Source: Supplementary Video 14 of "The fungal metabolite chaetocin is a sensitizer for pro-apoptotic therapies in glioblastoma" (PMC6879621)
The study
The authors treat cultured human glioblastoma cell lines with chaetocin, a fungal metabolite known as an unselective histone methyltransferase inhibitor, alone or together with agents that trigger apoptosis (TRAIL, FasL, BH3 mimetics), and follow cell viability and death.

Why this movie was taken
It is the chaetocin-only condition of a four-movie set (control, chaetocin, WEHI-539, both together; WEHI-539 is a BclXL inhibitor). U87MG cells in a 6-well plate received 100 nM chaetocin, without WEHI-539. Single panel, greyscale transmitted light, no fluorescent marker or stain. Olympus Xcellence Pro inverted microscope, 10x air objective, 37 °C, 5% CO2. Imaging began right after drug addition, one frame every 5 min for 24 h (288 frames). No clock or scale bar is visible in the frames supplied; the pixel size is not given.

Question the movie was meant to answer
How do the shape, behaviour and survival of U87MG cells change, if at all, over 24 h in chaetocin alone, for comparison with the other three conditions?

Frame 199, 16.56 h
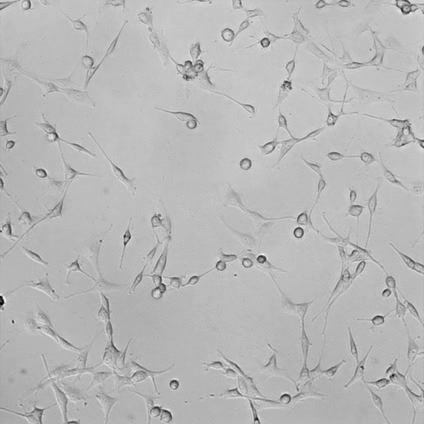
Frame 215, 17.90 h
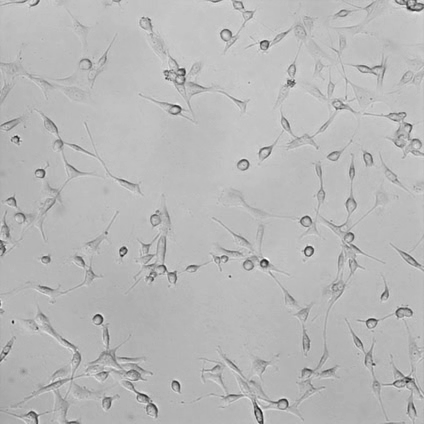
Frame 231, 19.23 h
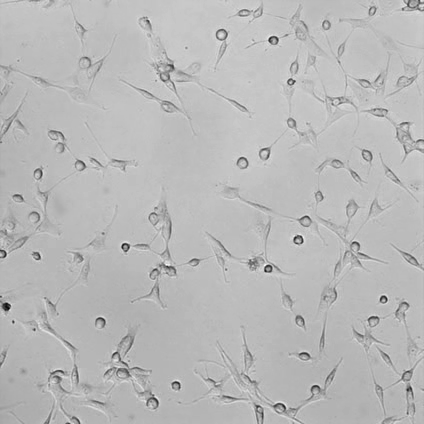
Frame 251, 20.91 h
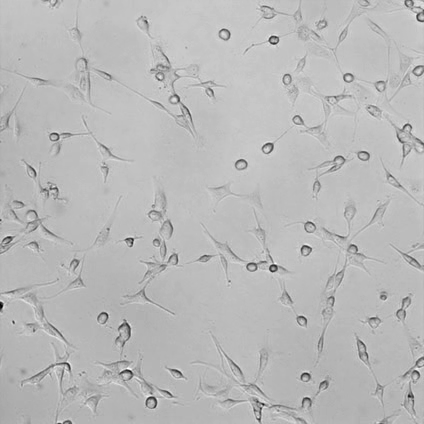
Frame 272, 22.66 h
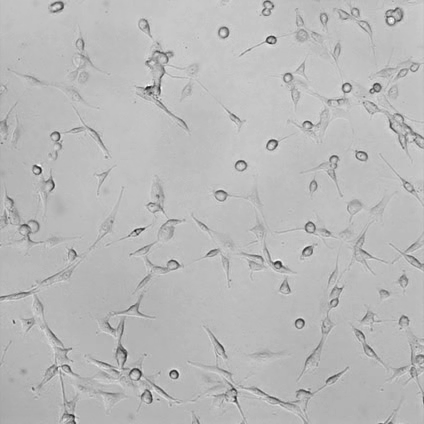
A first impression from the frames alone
An isolated cell becomes two-lobed, a granular rosette, two-lobed again and then one attached cell. Seen (sampled frames and notes): the cell is a sphere from about 17.1 h, two-lobed at 20.07 h, a rosette by 20.15-20.49 h, two-lobed again to 20.74 h, one oval at 20.91 h and attached by 21.24 h. Its isolation makes an overlapping neighbour less likely than elsewhere. Inference: a furrow formed and regressed under strong cortical contraction, which would leave one binucleate cell. Apoptotic rosettes do not normally recover. This is the cleanest candidate for failed cytokinesis in the movie.

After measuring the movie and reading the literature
Tumour cell bubbles violently, then remains one cell
A glioblastoma cell that had been round for nearly three hours suddenly bubbled all over and showed two lobes, then calmed down and settled as one living cell; untreated cells in the same paper bubble in the same way, so the drug need not be the cause.

Not testable here: no DNA or membrane marker exists, so mitosis, a true furrow and a binucleate product are inferred, and no drug-versus-control rate was obtained.

The event itself is real, in one cell. A spindle-shaped U87MG cell in the chaetocin-only movie rounds up at 17.1 h and stays a smooth sphere for about 2.8 h. It lengthens slightly, and within one 5-min frame its surface blebs. Five minutes later it shows two lobes, then a rosette for about 25 min, then two lobes that merge into one body. That body spreads and is one attached outline at 24 h. Blebbing starts one frame before the two lobes, a small correction. The single body measures 100-138 px against 114-132 px for the mother and 140-162 px for a doublet in the same movie; this favours one cell, but the ranges nearly touch. No second body leaves, and drift and duplicate frames are excluded.

Failed cytokinesis is the best reading, at about 65 per cent. I viewed 10 rosette events in close crops in four movies. Six had a two-lobed stage; three ended clearly as one cell and one probably; five were undecided and one may be death. Only two, the target and a Video 10 chaetocin cell, show both two lobes and a clear single end, and the Video 10 cell is the cleaner: furrow, rosette, dumbbell, one spindle-shaped cell. Against the reading, none of the 10 was followed to two clearly separate cells, doublets can later look like one outline, and one cell recovered after a rosette without clear lobes. Slippage and adhering daughters therefore remain open.

Four of the 10 rosettes are in untreated controls, Videos 9 and 13; one of these probably ended as a single cell. Rosette blebbing is thus not specific to chaetocin. Whether the drug makes it commoner is unknown: my sphere counts leaned that way but were biased by focus and are rejected. Duration of rounding did not predict outcome consistently.

In what I opened, the paper does not report the event. It mentions blebbing as apoptosis and counts cells per field; U87MG G2/M rises from 20 to 29 per cent, which is compatible but not evidence for this. Supplementary Fig. 4 was not opened. Blebbing with failed cytokinesis (PMC8065111) and regression to binucleate cells (PMC4891019) are known. What remains is an unlabelled U87MG example, of modest interest until nuclei are marked and outcomes counted blind.

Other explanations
(a) Two daughters that stay attached or overlap in one outline: about 15 per cent. For: the doublet of main 131-148 is two bodies at 153-172 but nearly one outline at frame 180; main 104-140 is two bodies at 140 and one outline at 152. Against: smooth single outline already at 251-253, area near the mother's. (b) Mitotic slippage with disordered contraction, one tetraploid nucleus: about 12 per cent. For: 2.8 h rounding; main 77-104 after about 2.2 h has a rosette without clear lobes. Against: early cleft. (c) Non-mitotic rounding and blebbing of a weakly attached cell: about 4 per cent. For: many long-lived spheres do neither. Against: two-lobed cleft. (d) Reversed apoptosis (anastasis): about 3 per cent. For: still frames look apoptotic. Against: same rosette in untreated cells, recovery within about 1 h without washout. (e) Tracking swap or imaging artefact: about 1 per cent. On cause, an increase by chaetocin is neither shown nor excluded.

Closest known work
Nearest opened: PMC8065111 (passages). HeLa cells: blebs at the poles of control anaphase cells; DIAPH1 depletion gives more blebbing in phase-contrast time-lapse and more multinucleate cells; it states that unequal pressure destabilises the furrow so that cytokinesis fails. Same: strong blebbing with failed division. Differs: HeLa, defined genetic cause, markers. PMC4891019 (passages): chrysotile, furrowed pairs fuse back into one binucleate cell, for example after 7 h in cytokinesis. Same: two become one. Differs: late bridge failure, other cells and agent. Abstract only: PMC5520019 (PARP inhibition, cytokinesis failure), PMC6274067 (slippage), PMC5655817 (anastasis). Two chaetocin searches found nothing on cytokinesis failure. What is left as new: only an unlabelled example in U87MG, with and without chaetocin.

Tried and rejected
Fixed gradient mask failed when the cell touched a neighbour (frames 206-215, 252, 256); replaced by local segmentation, itself noisy. Sphere counts gave tracks over 120 min: main 22, Video 10 10, Video 9 control 6, Video 13 control 0; rejected as drug evidence because the template came from the main movie and nearly failed on Video 13 (3 tracks). New templates there found 60 tracks, of which 34 were inspected; many were not spheres, so no rates. 'Long rounding predicts failure' rejected: Video 9 148-188 (about 3.3 h) ends as a doublet, while Video 9 163-204, rounded for only about 75 min, probably ends single. Undecided: main 104-140 and 131-148, main 191-217, Video 9 216-288, Video 13 40-104. Possible death: Video 13 34-96. Withdrawn: my earlier statement that the rosette cells of main 131-148 and 104-140 end as two cells.

